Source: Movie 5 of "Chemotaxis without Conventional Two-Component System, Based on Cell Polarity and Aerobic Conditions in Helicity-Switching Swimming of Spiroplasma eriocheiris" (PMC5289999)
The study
The authors examine how S. eriocheiris, a wall-less helical bacterium that infects crabs and swims without flagella, moves and behaves towards chemicals. They use genome sequencing, chemotaxis assays, light and electron microscopy and protein identification. Spiroplasmas were already known to swim by kinks in the helix travelling along the body.

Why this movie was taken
It is the tethered-cell assay, following one cell stuck to the glass of a flow chamber. Cells were grown aerobically and suspended in PBS with 0.1% fructose (the Results text says PSF). At 3.7 s in the movie the liquid is replaced by the same buffer with 20 µM methionine, an amino acid tested as an attractant. Phase contrast, no fluorescent marker; single panel, real time, frame interval not given, no printed clock. The caption gives an image width of 390 nm, which seems too small for cells stated to be 2–10 µm long, so treat the scale as doubtful. The second dark object at the left edge is not identified.

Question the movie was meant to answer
How does an attached cell move before and after methionine is added, and does its behaviour change?

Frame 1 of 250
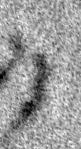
The main subject is a single *Spiroplasma eriocheiris* cell held on glass, a helical bacterium with no cell wall whose shape is set from inside. From other work, a ribbon of fibril protein and MreB-family filaments lies under the membrane along the helix. Switching a stretch of the helix between left- and right-handed creates a kink, and as kinks travel along the body, the cell rotates and pushes against the liquid. Fructose in the buffer should supply ATP through glycolysis. Attachment stops the cell from swimming away, so its motor output should appear as bending or turning of the free parts. Replacing the buffer with one containing methionine then asks whether the cell changes that output. How it might sense methionine is open, since spiroplasmas are not known to carry the chemoreceptor pathway of flagellated bacteria.

The cell is still in methionine-free buffer, extended and bent rather than rounded up, so its internal skeleton is holding its form. The slant changes near mid-body, with a denser patch just below; this could be a kink, a helical turn in focus or a passive bend. Individual turns are not resolved, and one frame cannot show activity or the attachment point. The neighbouring object may be another cell.

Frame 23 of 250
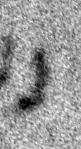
The cell is actively flexing or being bent at its lower half while the upper half stays nearly in place, so attachment probably lies along the upper limb and the lower limb is free. The lower limb first swings toward a more sideways angle, stretches out again around frames 12 to 14, then folds within one frame into a short, dense arm at a sharper elbow that persists through frame 23. This reversal argues against a steady push by flow, though Brownian bending of a flexible cell remains possible. If the motion is active, handedness switching in the internal ribbon probably reorients the limb at a kink. No kink can be followed along the body, because the elbow stays near the same level.

The distal tip is lost at the fold (frame 15) and returns only faintly, for example at frame 17, while the remaining arm darkens. The limb therefore probably tilts along the viewing axis rather than truly shortening. The neighbour also changes its slant, supporting a second flexible cell. This is probably still before methionine, giving a baseline of irregular movement.

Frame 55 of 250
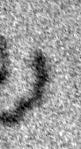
The free lower limb of the cell keeps reshaping, while the upper limb holds its position as expected near an attachment. The dense arm of frame 23 extends again by frame 28, which supports tilting rather than true shortening. The limb then curves smoothly with its main bend farther from the attached part (frame 34), and takes a zigzag with two opposite bends and its end turned downward (frame 39).

From frame 43 one bend can be followed: a sideways-pointing segment near the outer end moves steadily inward, lies halfway along the limb around frame 49, and reaches the attached part by frame 52, when a new sideways segment has appeared near the end. This amends the earlier note, since here the elbow is not fixed. A kink running from the free end toward the hold would do this; so would the free helix rotating by about one turn, which makes its bends appear to travel. From other work, helical cells partly bound to glass do rotate their free part, with reversals (PMC9710875). A passive hinge fits less well.

The cell shows no lasting change in behaviour. Without a known frame interval, this is probably still baseline, but methionine arrival cannot be placed.

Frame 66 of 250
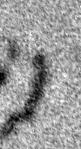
The attached cell keeps working its free limb, which switches between two zigzag forms about half a helical turn apart. Through frame 60 the limb points sideways just below the attached part and again near its free end, with a sharp step between. It is nearly smoothed out around frame 61, and from frames 62 to 66 a single sideways step stands midway along the limb, drifting only slightly outward. The change takes about two frames and half a turn, so the bends could have moved in either direction. A stretch of switched handedness travelling along the internal ribbon, or half a rotation of the free helix, would look the same.

Meanwhile the limb swings from sideways toward the line of the upper limb, which barely moves, consistent with attachment there. The reshaping without a lasting turn in one direction argues against flow alone.

The neighbour has swung part of itself toward this cell by frame 66, its middle now too faint to trace, which fits a second flexible cell. No response to methionine can be identified yet.

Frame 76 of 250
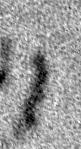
The attached cell's free limb makes two fast swings between nearly straight and folded, with the elbow forming close to the attached part. The double-bend step of frame 66 smooths into one broad curve by frames 68 to 69. At frame 70 the limb lies almost in line with the upper limb, yet by frame 71 it is folded at a sharp elbow nearer mid-body, which lasts through frame 73. It then swings back almost into line between frames 74 and 76, leaving two shallow offsets. A new kink starting near the attached part, or one moving inward, could explain the elbow; so could rotation of a bent helix. The outer limb fades around frame 71 and partly returns, so it probably leaves focus or blurs by moving fast rather than shortening.

The neighbour's faint middle becomes traceable around frames 71 to 73, joining its two dark parts, before its upper part swings away. A second flexible cell, perhaps held near its lower end, is now more likely. Neither body shows a lasting change attributable to methionine.

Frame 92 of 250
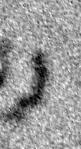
The cell straightens its free limb, then folds it back into a sharp elbow, repeating the kind of pose seen around frame 23 while the upper limb stays nearly in place. By frame 81 the limb lies almost in line with the attached part, with one small offset near its far end. It swings sideways abruptly by frame 84, then turns more gradually until it is short, dense and nearly crosswise at frame 89. By frame 92 it lengthens again, a fainter outer segment reappearing beyond a step, so tilting or defocus still explains the shortening better than contraction.

The return of a similar fold suggests a reversible cycle, probably handedness switching that turns the limb each time a kink forms at or passes the edge of the held region. Slow rotation of a bent helix would also repeat poses, and no kink can be followed from the elbow to the outer step. The neighbour changes little. The cell remains mobile, with no distinct shift attributable to methionine.

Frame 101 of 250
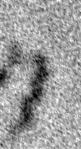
The cell throws its free limb out of the folded pose in about one frame, then holds it extended with two opposite bends. The swing between frames 92 and 93 leaves the limb briefly compact with a faint tip, probably tilted or blurred by speed; by frame 95 it is stretched out again. The bends then alternately sharpen (frames 97, 99, 101) and soften (frame 98) at nearly the same places. Travelling kinks should shift along the body, so this fits better a bent helix turning or rocking in place, unless kinks pass too fast to be followed. The upper tip barely moves while the body just above the elbow leans over, so attachment probably lies nearer that tip.

The neighbour's upper part swings toward this cell between frames 99 and 101 while its lower part stays put, supporting a hold there.

At usual video rates (25–30 frames per second, a guess), methionine would arrive around frames 93–111. Exchange flow could therefore contribute, but no response is distinguishable.

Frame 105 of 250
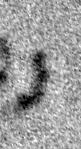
The cell folds its free limb again in two or three frames, returning to the elbowed pose of frames 23 and 89. The opposite bends soften at frame 102, the limb swings sideways by frame 103, and by frames 104 to 105 it is a short, dense arm with only a faint outer tip. The body above the elbow turns more upright while the upper tip holds, so the cell bends as a linked chain rather than swinging rigidly. A handedness switch near mid-body could reorient both segments at once, with the arm tilting out of focus; rotation of a bent helix would also do this.

The neighbour's upper part swings back away by frame 103, in the same sideways direction as this cell's free limb. A shared push from buffer exchange is therefore possible, but the cell reached this pose well before the estimated exchange window, so the fold is not evidence of a methionine response.

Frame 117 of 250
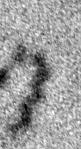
The cell holds its fold for about ten frames, then releases it abruptly, so it alternates between a fairly stable bent state and quick extension. The dense arm and faint tip change little through frame 115, while the body above the elbow leans and straightens slightly. By frame 117 the limb is stretched out in line with the nearly fixed upper part. A handedness switch that persists and then reverses could do this, as could rotation bringing a tilted limb back into focus.

The extended cell zigzags at fairly even spacing along its whole length. Some of the opposite bends I earlier read as kink pairs may therefore be ordinary helical turns.

The neighbour swings its upper part toward this cell by frame 109 and keeps it there, while this cell's arm stays folded. That mismatch weakens the idea of a shared push from buffer exchange. Methionine may now be present if the guessed frame rate is right, but holding and releasing a fold also occurred earlier, so no response stands out.

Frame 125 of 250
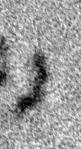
The cell stays extended only briefly, then brings its free limb back into the fold, so it is still switching between the same two poses. Through frame 121 the limb remains stretched out, with its outer bend softening at frame 118 and standing out again at frames 120 and 121 in nearly the same place, which fits a helix rocking or turning better than a kink travelling outward. The outer limb fades at frame 122, is fully extended again and bent downward at frame 123, then swings sideways at frame 124 and becomes a short, dense arm by frame 125, while the upper tip hardly moves.

The outer part that was fully visible at frame 123 is faint at 124 and nearly lost at 125, so it is probably tilting out of focus or blurring, not contracting. A handedness switch near the edge of the held region could drive the fold, as could rotation.

The neighbour swings its upper part away by frame 118, several frames before this cell folds, further weakening a shared flow push. If methionine has arrived, it has neither stopped the cell nor given it a new pose.

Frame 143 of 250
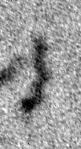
The cell begins to slide lengthwise through its hold, from the lower limb toward the upper end. The upper end, which has stood at one level until now, advances steadily from about frame 130 to 143, with a sharp, fully contrasted tip throughout. A limb tilting up into focus should instead fade in. The lower arm tends to shorten over the same period. The mid-body bend and the elbow stay at about the same levels, which is what a helix threading forward like a screw would show, because each new turn takes the place of the last. Opposite tilting of the ends remains possible but fits less well. This corrects my earlier placement of the attachment near the upper tip: a hold along the middle of the body now fits better, with both ends partly free.

The lower arm stays short and dense, lengthens into a stepped limb at frames 136 to 138, then shortens again by frame 140, so the fold loosens and returns.

The neighbour swings toward this cell around frame 138, partly back, and toward it again by 143, pivoting on its lower part. Methionine is probably present by now. Such sliding was not seen before, but loosened attachment or exchange flow could also start it.

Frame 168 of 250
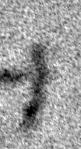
The cell goes on sliding through its hold, then reverses. The upper end reaches farthest around frames 150 to 157, while the lower limb shrinks to a stub. From about frame 160 the upper part shortens and the lower limb grows by a similar amount through frame 168. The mid-body bend keeps its level, so the helix probably threads back and forth like a screw; paired opposite tilting is a weaker alternative. Spiroplasmas swim by such screw-like advance and can reverse it (PMC8432965), so this may be swimming effort against the hold.

At full reach the upper end leans toward the neighbour's side (frames 147 to 151), is thrown to the opposite side at a sharp corner (frames 152 to 155), and is back by 156. Handedness switching where the end leaves the hold could make this flick; rotation of a bent end remains possible. By frame 160 the lower fold has opened, leaving the cell nearly straight.

The neighbour's free part crosses to this cell's lower arm at frames 144 to 147, then points sideways at its middle from frame 149. Overlap and contact cannot be told apart.

Sliding and upper-end flicks are new and probably follow methionine's arrival, but loosened attachment, exchange flow or the neighbour could equally explain them.

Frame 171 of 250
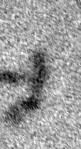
The cell bends its free lower limb sideways again, slowly at first and then abruptly, so the hinge below the held middle still works. The limb turns only slightly through frame 170, then swings out at a clear elbow by frame 171, with a small step partway to its faint end. Unlike the earlier short, dense folds, the limb keeps nearly its full length, so most of this motion is real bending in the focal plane rather than tilting. The dense stretch shifts toward mid-body as the limb turns. That could be a handedness switch moving inward, but a limb pivoting at the elbow or a rotating bent helix would look similar.

The upper end draws back almost to the level it held early in the movie, completing the backward slide. The lower limb does not visibly lengthen meanwhile, probably because its turned outer part is faint, so this interval alone cannot separate sliding from tilting.

The neighbour hardly moves, arguing against a shared flow push. Methionine is probably present, yet similar elbows formed during the likely baseline, so this bend shows no distinct response.

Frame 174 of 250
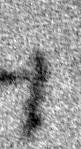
The cell straightens its free lower limb within about two frames, and it does so in sequence from the held middle outward. At frame 172 the inner part of the limb has already turned back toward the body axis while the end still points sideways, giving two opposite bends at once. By frame 173 the elbow has largely smoothed out and the densest bend lies near the free end, where it stays at frame 174 with a short, faint tip beyond it. A kink leaving the elbow and running outward would produce this order, perhaps reversing the inward shift suggested at frame 171. Elastic recoil with the tip lagging in the fluid, or rotation of a bent helix, could look similar.

The upper end changes little, supporting the hold near mid-body. The neighbour's faint tip now seems to reach this cell's side, but overlap cannot be told from contact. Methionine is probably present, yet fast unfolding also occurred earlier, so this is not a distinct response.

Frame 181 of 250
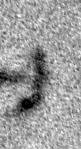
The cell pauses with its free lower limb extended, then snaps it back into a fold, still alternating between the same two poses. Through frame 177 the dense bend stays near the free end and sharpens into a small step, instead of running off the tip. This weakens the outward-running kink I suggested at frame 174, unless the kink stalled there. By frame 179 a new elbow has formed nearer the held middle and the dense patch lies closer to it. Handedness switching in the inner limb, or a kink moving back inward, could do this; so could rotation of a bent helix.

The limb is most compact at frame 180, then a faint tip reaches out sideways by frame 181, so it was probably tilted along the viewing axis rather than contracted. The upper end hardly moves.

The neighbour's tip draws back from this cell by frame 177, so any contact was not lasting. Methionine is probably present, but this fold matches earlier ones and shows no distinct response.

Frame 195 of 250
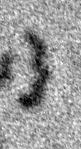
The cell slides toward its upper end a second time while holding its lower fold. The upper end reaches progressively farther from mid-body from about frame 182, then leans toward the neighbour's side from frame 193, leaving the cell a broad arc by frame 195. The lower limb loses its outer tip and becomes a stub over the same period, and the mid-body bend and lower elbow stay near the same levels, as in the first slide of frames 131 to 156. The tip stays sharp as it advances, so threading of the helix through the hold explains this better than opposite tilting of the ends. The return of the same lean at the same reach suggests that the next helical turn is simply emerging from the hold; handedness switching in the upper limb could also curve it.

The neighbour stays pointed at this cell through frame 193, then swings abruptly upright by frame 195. Its free part moves in roughly the same direction as this cell's upper end, but this slide began ten frames earlier, so a shared push cannot have started it. Methionine is probably present. The slide repeats a behaviour absent from the likely baseline, though one cell cannot show that methionine caused it.

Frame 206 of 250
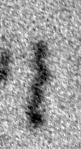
The cell swings both free ends from the neighbour's side to the opposite side and begins to slide back through its hold. The lower fold opens first, at frame 197, and its tip curves the other way by frame 199. The upper end is then thrown away from the neighbour at a sharp corner, clearest at frames 200 and 201, which relaxes by frame 203. By frame 206 the upper end has drawn back part of the way and the lower limb has lengthened. The middle keeps the same bend throughout, as expected if the helix threads through it like a screw. Handedness switching on either side of the hold would flip the ends; rotation of a bent end during the slide would look similar.

The upper corner resembles the one at frames 152 to 155 and again comes near the farthest reach, so it is a repeatable pose. There, however, the lower fold opened only afterward, which argues against a fixed order of bends along the body.

The neighbour leans the same way around frames 199 to 202 and returns by frame 204, so a shared push or fluid coupling could contribute. By frame 206 the cell is extended and zigzagged again, with no lasting shift attributable to methionine.

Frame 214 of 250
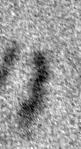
The cell finishes sliding back through its hold, then swings its free lower limb sideways. The upper end draws back to the level it held early in the movie by about frames 210 to 212, and the lower limb lengthens around an unchanged mid-body bend, as in the return of frames 158 to 172.

Meanwhile a bend passes along the lower limb toward the hold, against the direction of the slide. By frame 209 the tip points away from the neighbour. From frames 210 to 213 the bend facing that way appears progressively nearer the middle, while the outer segment turns back toward the body axis. A kink entering at the free end and running inward would do this; in spiroplasmas, kinks typically start at the tapered end and travel along the body (PMC8432965). A rotating helix also makes its bends appear to travel, so this remains a hint. The limb then swings toward the neighbour's side within about a frame, its end becoming faint.

The neighbour leans toward this cell from frame 209 and stays there, so it does not follow these bends. Methionine is probably present, but the bending itself shows no distinct response.

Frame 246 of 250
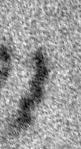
The cell goes through two more rounds of folding and extension in its free lower limb, so its motor machinery is still working late in the movie. The limb is a dense, elbowed arm at frame 219, stretched and stepped at 225 and 230, folded again at 235 and 241, and extended by 246. Before the second fold, the bend near the free end becomes denser and the tip beyond it turns sideways; the next elbow lies nearer the held middle. This order resembles frames 177 to 179 and fits a kink moving inward, but a separate bend or rotation of a bent helix could also produce it, and the passage itself is not seen.

The upper end leans toward the neighbour at frame 241 and straightens by 246 around the same mid-body bend, supporting the hold there. The neighbour's free part shortens, reaches toward this cell, then curves upright, without matching these folds.

Methionine is probably present, but the same poses occurred in the likely baseline. A change in switching rate would require counting folds across many cells.

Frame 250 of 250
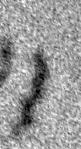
The cell ends the movie in its extended state, with only a small adjustment of its free lower limb. From frame 246 to 247 the outer limb turns closer to the body axis, and its diffuse tip becomes a distinct segment angled toward the neighbour's side. The bends then stay at nearly the same levels through frame 250. A static zigzag fits ordinary helical turns, or kinks that have stalled, better than kinks travelling along the body. The upper part and mid-body bend barely move, at the level they held early in the movie.

The neighbour's free part rocks slightly and reaches farther upward, while this cell's pose changes little.

Methionine is probably still present, and the lower limb has gone on folding and reopening about as often as in the likely baseline, roughly ten switches per hundred frames. The two slides through the hold, between about frames 130 and 212, had no counterpart earlier and have ended. They are the only candidate response in this movie, but one cell, with loosened attachment and exchange flow as alternatives, cannot show that methionine caused them.

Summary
*Spiroplasma eriocheiris* has no wall or flagella. From other work, an internal ribbon of fibril and MreB-family proteins shapes its helix, and switching helix handedness makes kinks that travel along the body and drive swimming (PMC8432965). Here the glass holds one cell along its middle, where the helical bends stay put throughout, so movement appears in its two ends.

The lower limb alternated between an extended, zigzag form (frames 1, 95, 117, 250) and a dense, elbowed fold (frames 23, 89, 105–115, 125, 143, 181, 241), often switching within one to three frames. Its apparent shortening in the fold was probably tilt or defocus. The upper end stayed still until about frame 130. It then advanced and drew back twice (out by 156, back by 172; out by 196, back by 212), by about a fifth of the visible cell, while the lower limb lost and regained a similar amount. The cell most likely slid through its hold like a screw. At each farthest reach the upper end flicked sideways (frames 152–155 and 199–202). A bend could be followed inward along the lower limb (frames 43–52) and probably again later (210–213). Handedness switching could drive these changes; rotation of the free helix or Brownian bending remains possible.

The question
The movie answers this partly. Before methionine, the attached cell folds and reopens its lower limb irregularly (frames 1–92), without sliding. Methionine arrives at 3.7 s, around frames 93–111 if the movie runs at 25–30 frames per second, which is a guess. Afterward the lower limb keeps the same two poses and switches about as often, roughly ten times per hundred frames both before and after. What is new is the sliding, from about frame 130 to 212, which then stops. It could be a response, since spiroplasmas change direction by reversing their kinks (PMC8432965). Looser attachment, exchange flow or the neighbour, which also held an unusual sideways posture at frames 149–193, could equally explain it. One cell, without a known frame interval or buffer-only exchange, cannot decide.

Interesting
First, the cell slides back and forth while its mid-body bend stays at one level. That is expected of a helix screwing through a fixed path. Confidence is good for the exchange of length between the ends, moderate for screw motion, low for methionine as the cause. Repeating the exchange with and without methionine on many cells would test the cause; a mark on the cell surface would test the motion.

Second, the lower limb repeatedly folds at a similar level (frames 23, 89, 143, 181), and the upper end flicks at a similar level too (154, 200). Both lie where the steady stretch ends, so the edges of the hold may act as hinges, or the ribbon may have preferred switching sites. The recurrence is fairly certain, its cause is not. Comparing cells tethered at different points would separate these.

Third, a bend moved inward by about one helical turn in some ten frames (43–52). At 30 frames per second, a guess, that is about three turns per second, slower than the roughly 12 per second reported for helix rotation in swimming spiroplasmas (PMC9710875). Drag by the hold could slow it. Confidence is moderate for the direction and low for a kink rather than rotation. High-speed imaging that reads handedness, with energy-depleted cells as a control for Brownian bending, would test this.

